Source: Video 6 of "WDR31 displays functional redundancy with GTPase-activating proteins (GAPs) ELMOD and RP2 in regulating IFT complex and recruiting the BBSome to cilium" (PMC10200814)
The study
The authors study three genes, wdr-31 (WDR31), elmd-1 (ELMOD) and rpi-2 (RP2; ELMOD and RP2 are GTPase-activating proteins), in the cilia of C. elegans sensory neurons, using single, double and triple mutants. They film fluorescent proteins of intraflagellar transport (IFT), the two-way movement of protein particles along cilia.

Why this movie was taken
To follow BBS-7::GFP (white on black), a subunit of the BBSome, a complex carried by IFT. The transgene is multi-copy. A text card comes first. The closing frame has six panels. Top: wild type, wdr-31(tm10423), rpi-2. Bottom: elmod-3;rpi-2 (presumably the paper's elmd-1;rpi-2), wdr-31;elmd-1;rpi-2, wdr-31;elmd-1. Each has a white bracket; the wild type also has an arrowhead; neither is explained. Scale bar 3 µm. Whether these are head or tail cilia is not labelled. No clock is seen; the other IFT movies were taken at three frames per second, and the rate here is not stated separately.

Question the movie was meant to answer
Where is BBS-7::GFP, and how does it move, in each genotype?

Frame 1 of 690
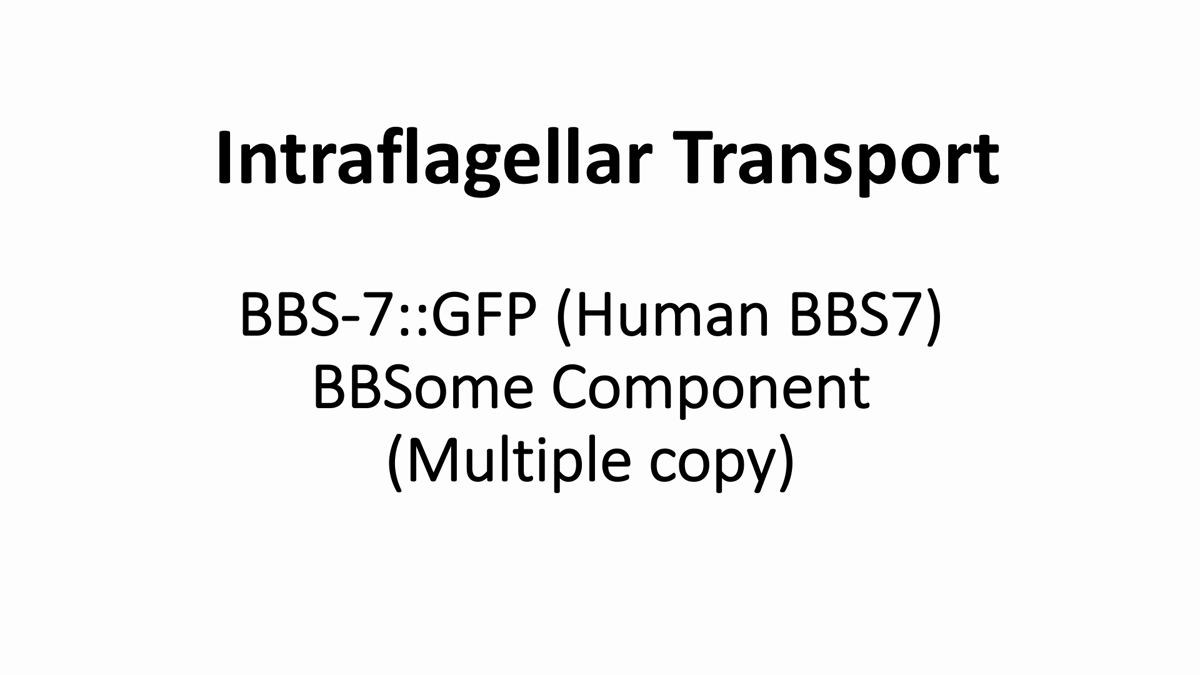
The system is the cilium at the dendrite tip of C. elegans sensory neurons, the antenna that carries receptors for the worm's surroundings. Known from other work, a cilium makes no protein of its own, so IFT trains supply it: kinesin-II and OSM-3 haul them from the base, through the transition zone, toward the tip, and dynein-2 brings them back. The BBSome, which includes BBS-7, rides these trains, helps hold their IFT-A and IFT-B parts together in worms, and helps export membrane proteins. In a normal cilium, BBS-7::GFP should therefore gather at the base and travel as moving particles in both directions.

The experiment asks whether WDR31, ELMOD and RP2 are needed for this traffic. ELMOD and RP2 speed GTP hydrolysis by small ARF-family GTPases, switches that control ciliary cargo and membrane association. Losing them could probably disturb BBSome recruitment, entry or return, and combined mutants would test whether the genes share work.

No cilium is visible yet: the card only names the reporter, so the neurons' state is unknown. It does say the transgene is multi-copy, so BBS-7 may be overproduced, and an excess could alter its distribution or hide a weak recruitment defect.

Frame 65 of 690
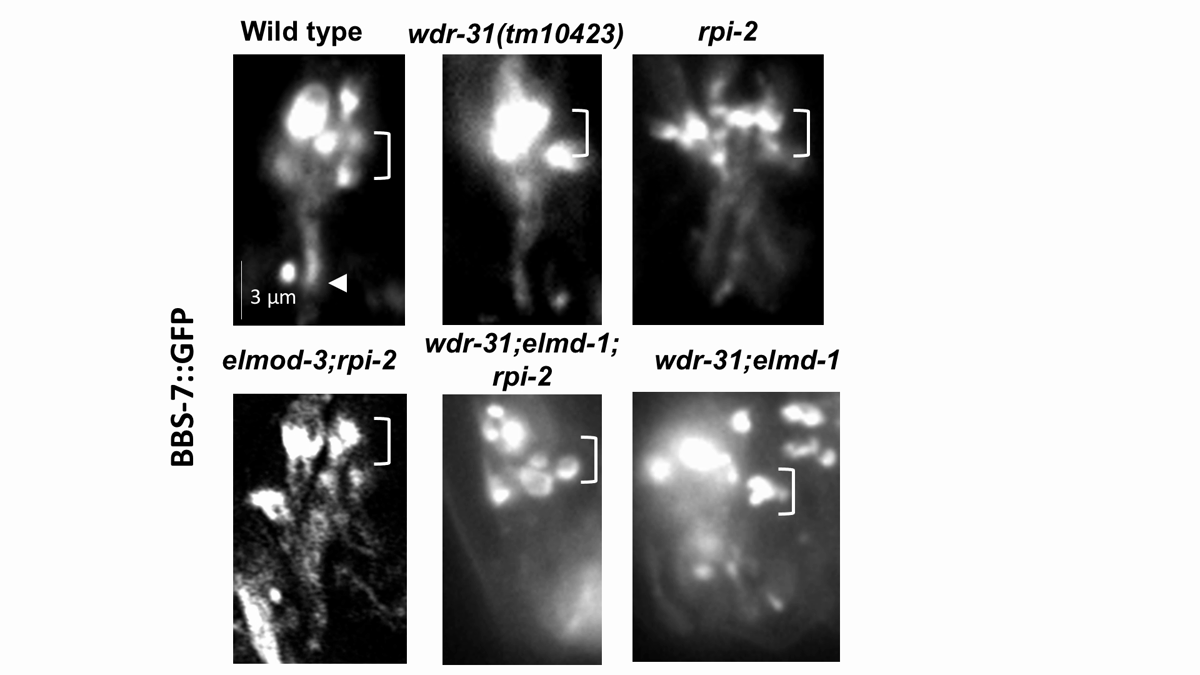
In wild-type neurons, BBS-7::GFP is concentrated in bright pools, with a weaker signal along the cilia toward the arrowhead. The study's OSM-6 movie labels the same kind of bracket as the cilia base, so the pools inside it are probably ciliary bases; the largest wild-type pool lies mostly on the dendrite side of the bracket, so it may be the dendrite end just below the cilium, where BBSomes also gather in normal worms (PMC11970479). This fits a BBSome reservoir that feeds IFT trains, though the multi-copy transgene may enlarge it. The wdr-31 and rpi-2 single mutants and the elmd-1;rpi-2 double still have BBS-7 along their cilia, so none of these losses abolishes its entry.

The triple mutant differs: its pools remain, some rounded and almost ring-like, but no clear shaft stands out beyond them. The wdr-31;elmd-1 double is intermediate, with strong pools and only faint streaks and spots farther out. WDR31 and the two GAPs may share a role in moving the BBSome from base to cilium. Alternatively, these cilia are short or out of focus, or the higher background hides weak signal. One frame cannot show particle movement.

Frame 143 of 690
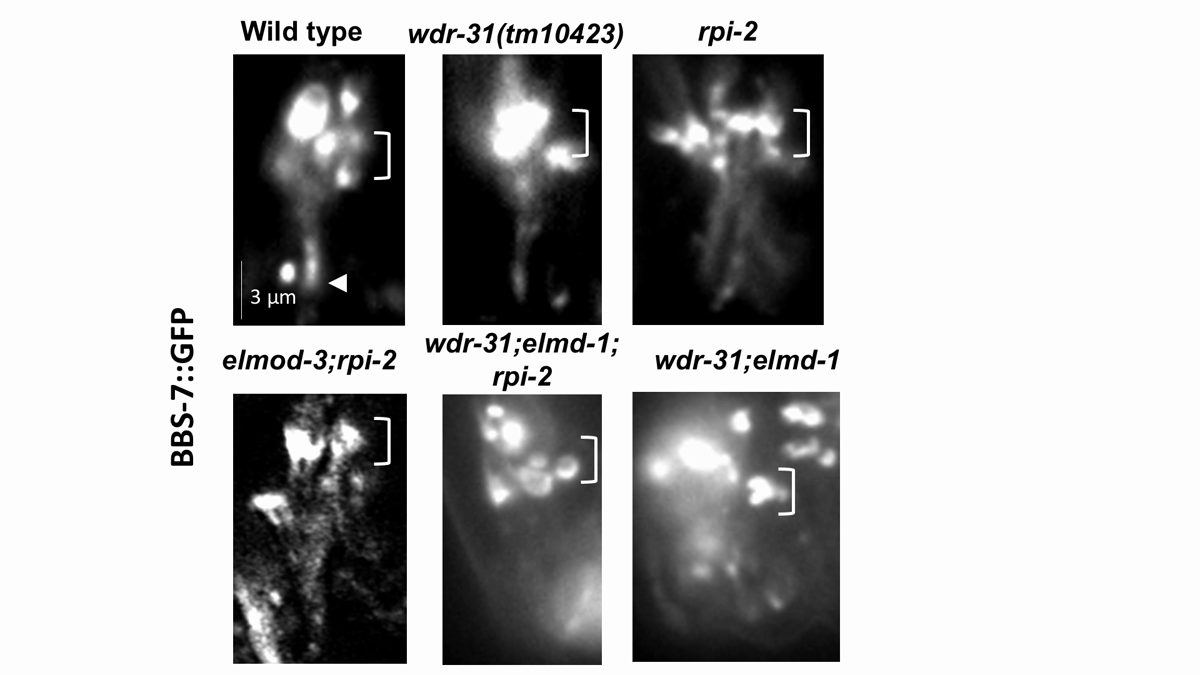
BBSomes are riding outward-bound IFT trains in wild type and in both single mutants. In wild type a BBS-7 patch leaves the proximal shaft at about frame 107 and reaches the streak beside the arrowhead by frame 143. In wdr-31 a patch runs along the distal shaft over about frames 107–137, and in rpi-2 another sets out along one shaft by frame 131. At three images per second, the rate used for the other IFT movies, they travel at about 0.9–1.2 µm/s, in the range known for outward IFT in worms (0.7–1.2 µm/s, PMC5145144). The base pools stay bright meanwhile, so neither single loss stops BBSomes from boarding trains.

The triple mutant's rounded pools keep their arrangement, and no clear shaft or moving patch emerges. That persistence makes a momentary gap in traffic less likely, but short or out-of-focus cilia remain possible. The faint distal spots in wdr-31;elmd-1 stay in place, perhaps as stalled BBSome accumulations or as other cilia seen in cross-section. In the elmd-1;rpi-2 double, patches seem to creep outward along the shaft, but grain and dimming, probably from bleaching, make this tentative.

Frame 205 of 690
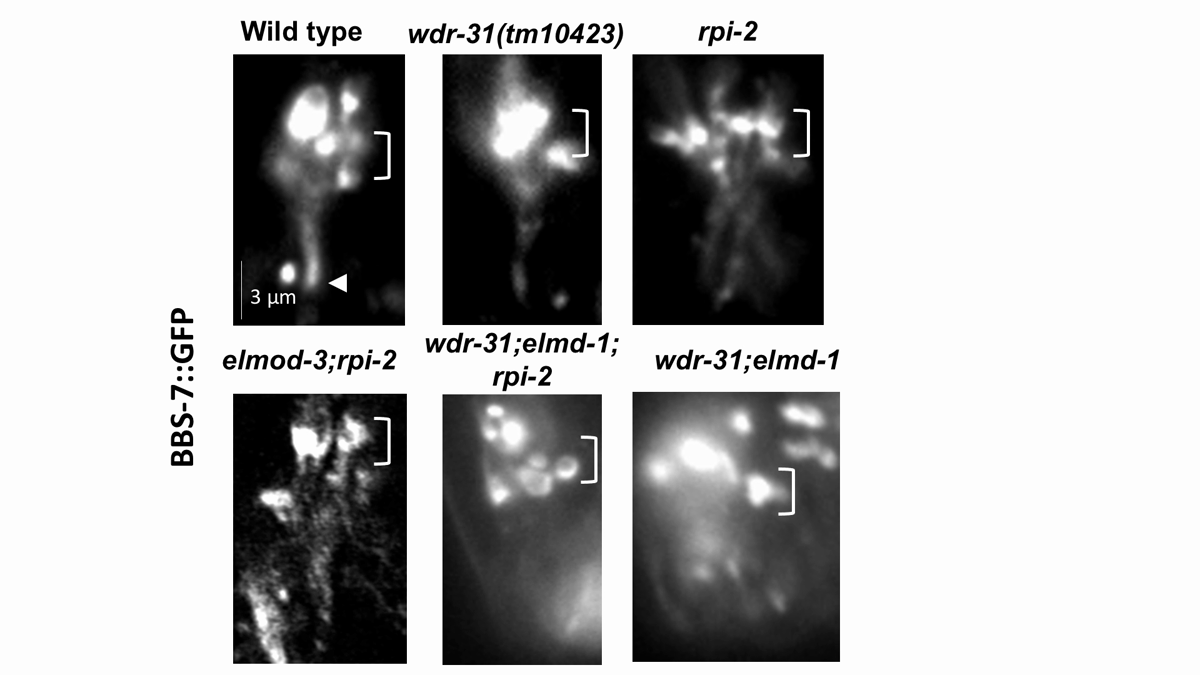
In wild type, BBS-7 gathers into a compact spot at the arrowhead as the train that left the proximal shaft arrives there; the enrichment then spreads back into a streak while a further patch follows along the shaft. This fits IFT trains delivering BBSomes to the far end of the cilium, where, from other work, they are remodelled before dynein-2 carries them back. The spread toward the base may mix departing and arriving trains, which overlap here. In rpi-2 the outward-bound patch continues along its shaft until about frame 161, and wdr-31 also keeps sending BBS-7 outward, so neither loss empties the cilium or halts traffic.

The triple mutant's rounded, partly ring-like pools barely change, and no clear shaft or travelling patch appears. BBS-7 there may be held at the membrane of enlarged ciliary bases, though this is a guess. In wdr-31;elmd-1, the distal spots blur briefly but keep their places and slightly elongated form, so they could be static accumulations or short stretches of tilted cilia. The elmd-1;rpi-2 shaft signal persists, and a patch appears to advance along it through frame 205, tentatively outward transport.

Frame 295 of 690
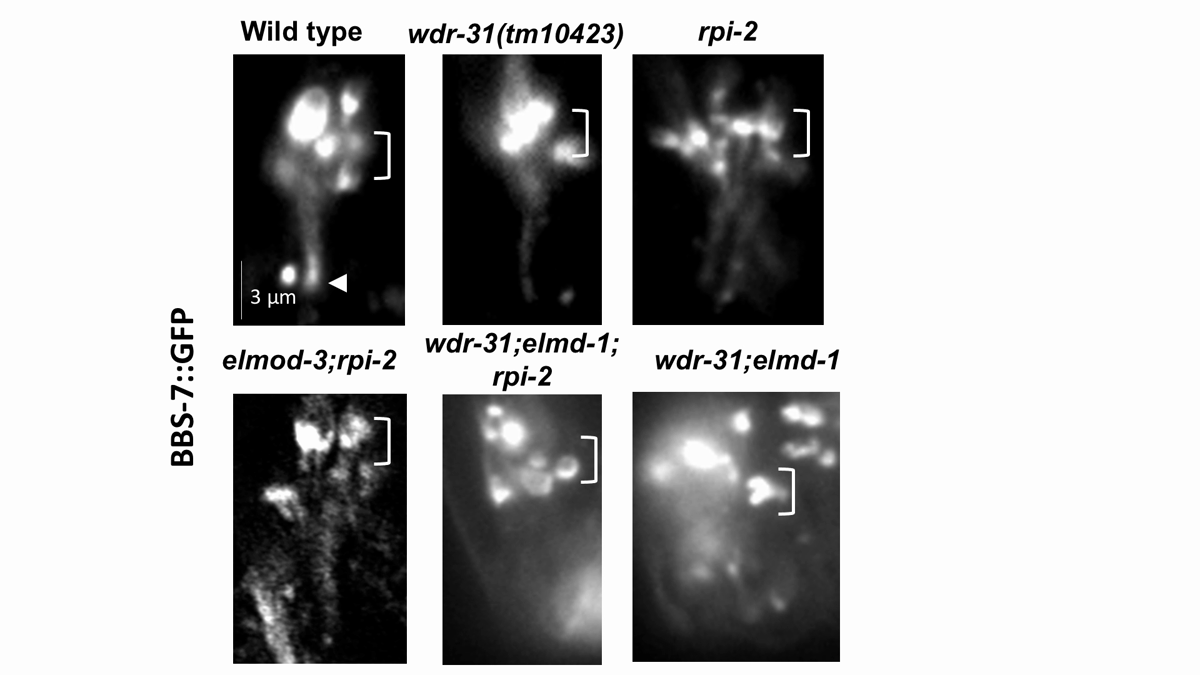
The clearest transport event is in wdr-31: a broad BBS-7 load starts on the upper shaft at about frame 211, slides outward and packs into a bright distal patch by frames 241–253. At three images per second it moves at roughly 1.3 µm/s, so outward IFT carries BBSomes well without WDR31. The patch then weakens. In the last view the wdr-31 shaft, its pool and the isolated spot all move sideways together by about 0.3 µm, which is worm movement, not transport.

Wild-type BBS-7 crosses the shaft in both directions: baseward and outward tracks overlap, and a patch midway along the shaft at frames 243–249 fades as the distal streak lengthens. The base pools and neighbouring spot keep their brightness and creep slowly together in the distal direction, so small displacements of the streak itself are partly worm drift. The rpi-2 shafts keep their signal.

The triple mutant's ring-like pools persist without a clear shaft, consistent with BBSomes retained near the base. In wdr-31;elmd-1, the distal spots and the bracketed pool hold their places. In elmd-1;rpi-2 a patch may reach the distal shaft by about frame 250, but the grain leaves this tentative.

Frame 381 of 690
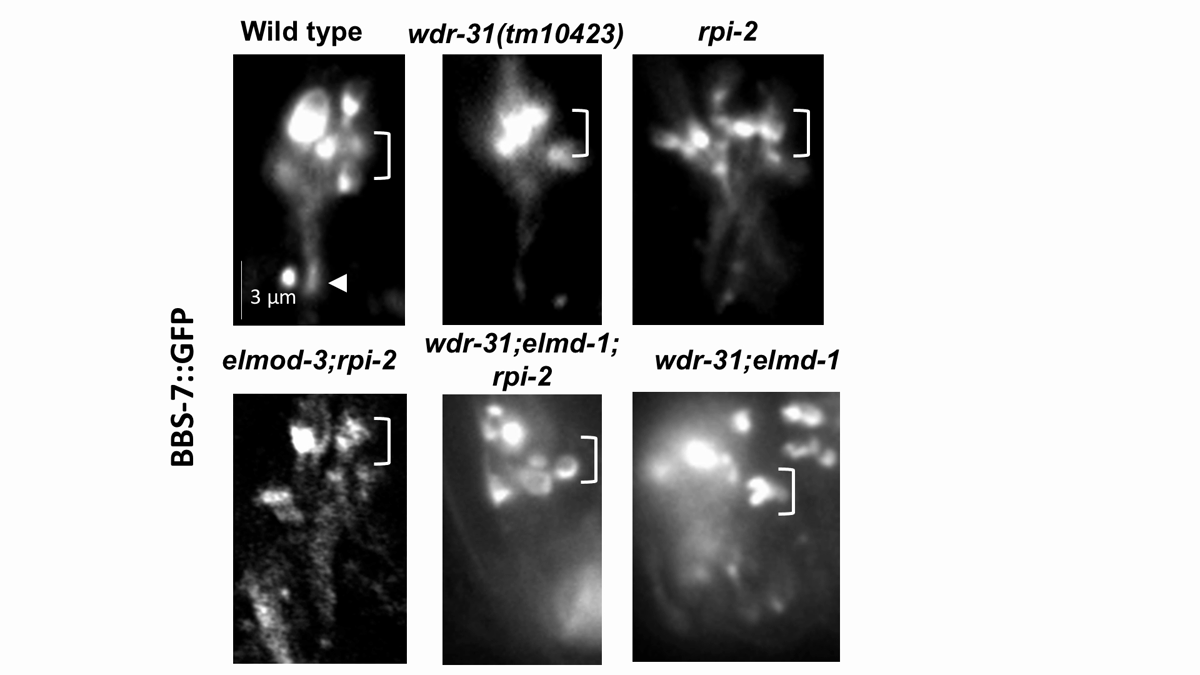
In wild type a large BBSome load leaves the ciliary tip and travels back to the base. The enrichment beside the arrowhead stretches baseward from about frame 307, its bright front runs up the shaft, and it merges with the proximal shaft by about frame 355, after which the distal segment is dimmer. At three images per second this is about 1.2 µm/s, close to dynein-2-driven return known in worms (about 1.4 µm/s, PMC5145144). The neighbouring spot does not travel with it, so this is not drift or a focus change.

In rpi-2 the traffic visible along one shaft runs outward: a patch moves to the distal part over about frames 331–355 and another is under way by frame 375. In wdr-31 patches still come and go along the shaft against a steadily fading background; their return to the base is not resolved clearly.

The triple mutant's pools stay fixed. The faint line to one side of them, present since the first view, follows the edge of the hazy tissue and carries no clear moving patch, so it is more likely a tissue boundary than a cilium. In wdr-31;elmd-1, the distal spots weaken without travel, while elmd-1;rpi-2 dims further, probably through bleaching.

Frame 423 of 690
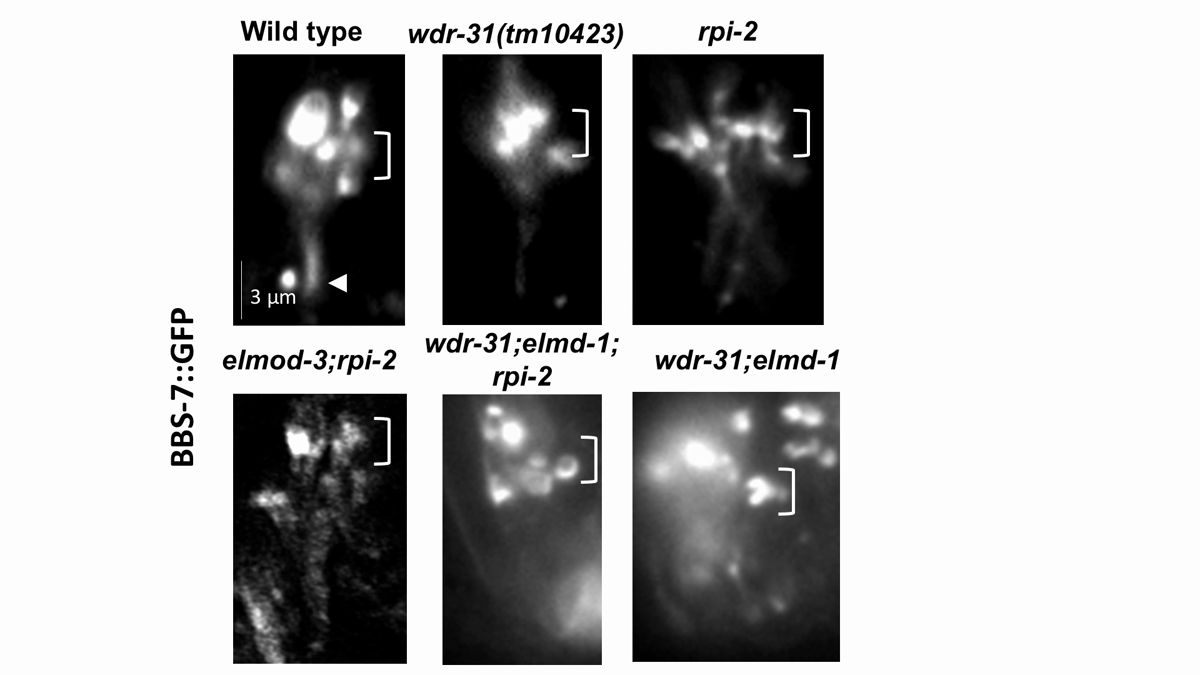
In wild type BBSomes come back out to the tip: a patch appears midway along the shaft at about frame 399–405 and runs into the enrichment beside the arrowhead, which becomes a longer, brighter streak by frame 423. After the large baseward load seen before, this fits reloading of the distal cilium by an outward train, with the base pools still undrained, though the track is weaker than the baseward one.

In rpi-2 the outward patch finishes its run along the shaft by about frame 399. In wdr-31, the distal segment dims to a thin, uneven thread, but the base pool and haze are fading as well and the cilium keeps its position. Bleaching is therefore the main reason for the loss, and a transport failure cannot be inferred.

The triple mutant's ring-like pools and faint side line are essentially unchanged, and nothing is seen to travel away from the pools. In wdr-31;elmd-1, the distal spots persist without travel. The elmd-1;rpi-2 shaft also persists, while an outlying pool shrinks as the whole panel fades, as bleaching would cause.

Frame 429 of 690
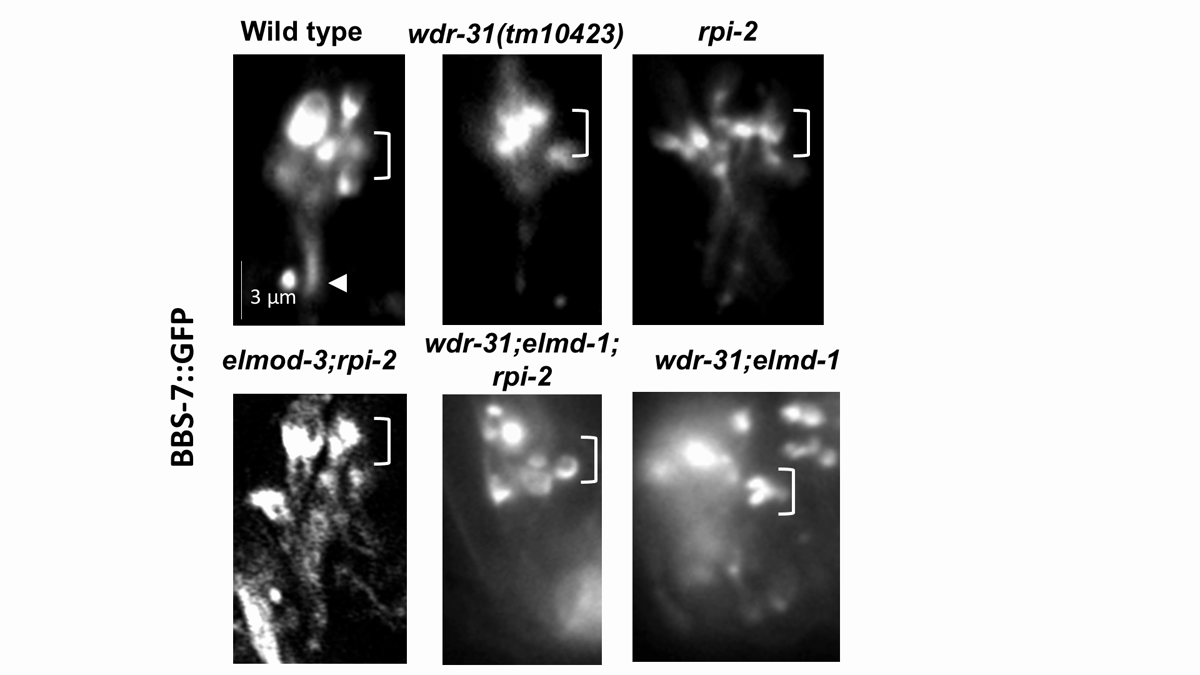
The sudden brightening in elmd-1;rpi-2 is not BBSomes flooding into the cilia: the panel's clip has started again from its first image. Every structure in it returns to its opening brightness and position in one step, so the earlier slow dimming of pools, shafts and tissue was bleaching, and the apparent shrinkage of the outlying pool was loss of fluorescence rather than of BBSomes. In the unbleached images, BBS-7 is clear in the pools, the main shaft and a finer side process, so this double mutant still admits the BBSome. From here this panel adds no new biology, only a second look.

In wdr-31, a weak patch forms near the end of the distal thread, fitting a BBSome cluster there, but a single image step cannot give its direction. Wild type, rpi-2, wdr-31;elmd-1 and the triple mutant's ring-like pools show no clear change.

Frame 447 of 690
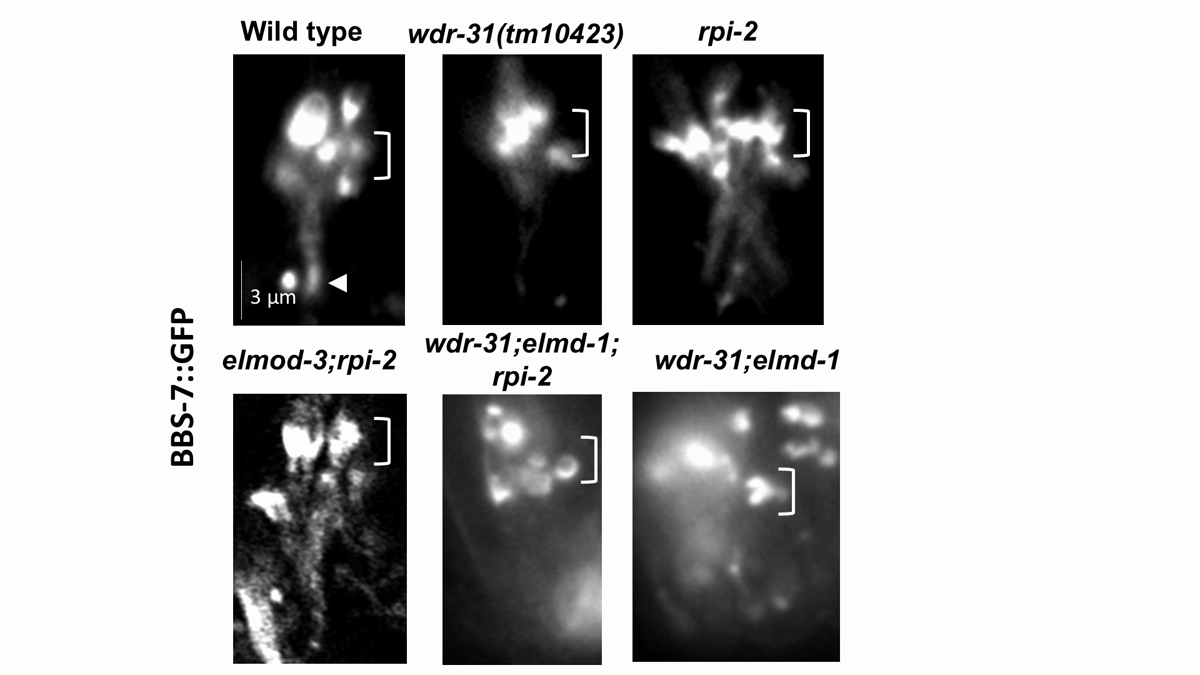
The jump in rpi-2 is not a surge of BBSomes into cilia. Pools and shafts all become about 1.6 times brighter between one acquired image and the next, with no front moving out from the base. Nor is it a restart of the clip, because the pattern still matches the image just before and no earlier one. Stronger illumination, exposure or display scaling of this image is the likely cause. It briefly reveals BBS-7 along several long rpi-2 shafts out to a distal spot, so loss of RP2 alone does not block entry. Until this jump the panel had been fading slowly overall, as expected from bleaching.

In wild type, the distal enrichment moves tipward: the shaft behind it dims while the far end beside the arrowhead brightens, as expected when an arriving train compacts at the tip. The wdr-31 distal patch fades into a thin thread as the cluster disperses or bleaches. The elmd-1;rpi-2 panel fades again, repeating its opening images. The triple mutant and wdr-31;elmd-1 show no clear redistribution.

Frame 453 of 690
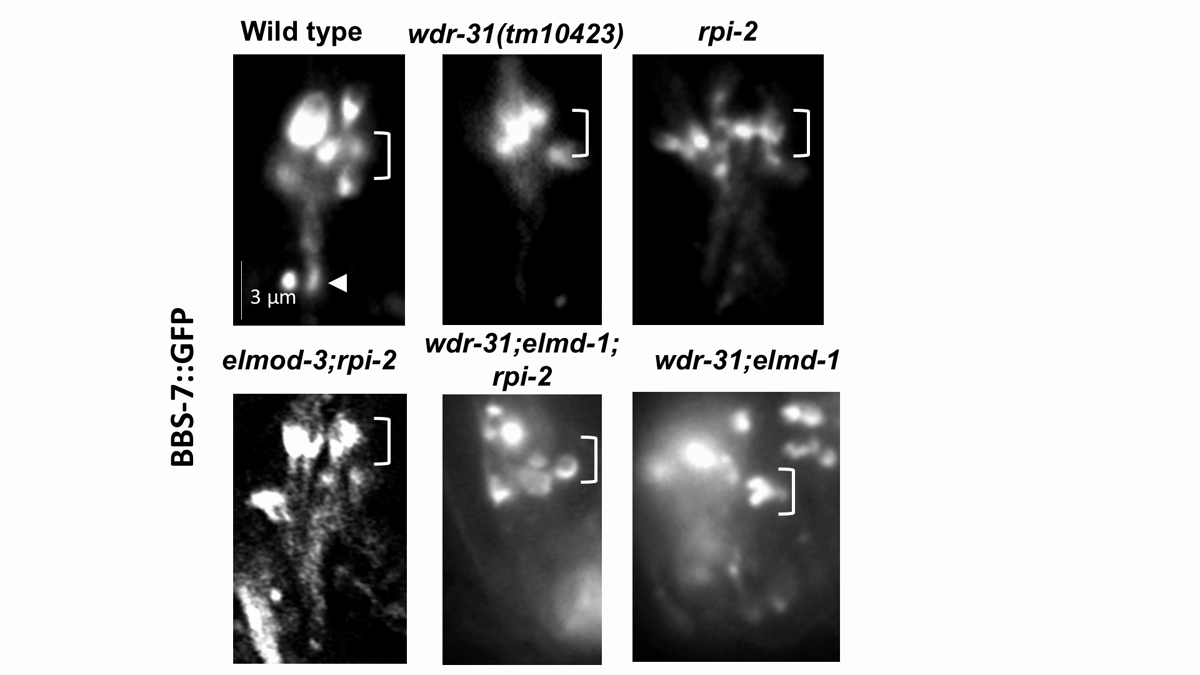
BBSomes have not left the rpi-2 cilia, although their signal falls sharply. Base pools, shafts and the distal spot return together, in one step and in the same positions, to the brightness they had just before the jump. A single acquired image was therefore brighter than its neighbours, through illumination, exposure or display scaling. The gradual loss of signal around it still fits slow bleaching. The dimmer shafts still carry BBS-7 out to the distal spot, so RP2 loss alone still permits entry.

In wild type, BBS-7 becomes slightly more concentrated at the far end beside the arrowhead while the shaft just behind it dims a little, continuing the compaction at the tip. In wdr-31, pool, haze and thread all fade slightly together, which is bleaching. The elmd-1;rpi-2 shaft persists, and the triple mutant and wdr-31;elmd-1 show no clear redistribution.

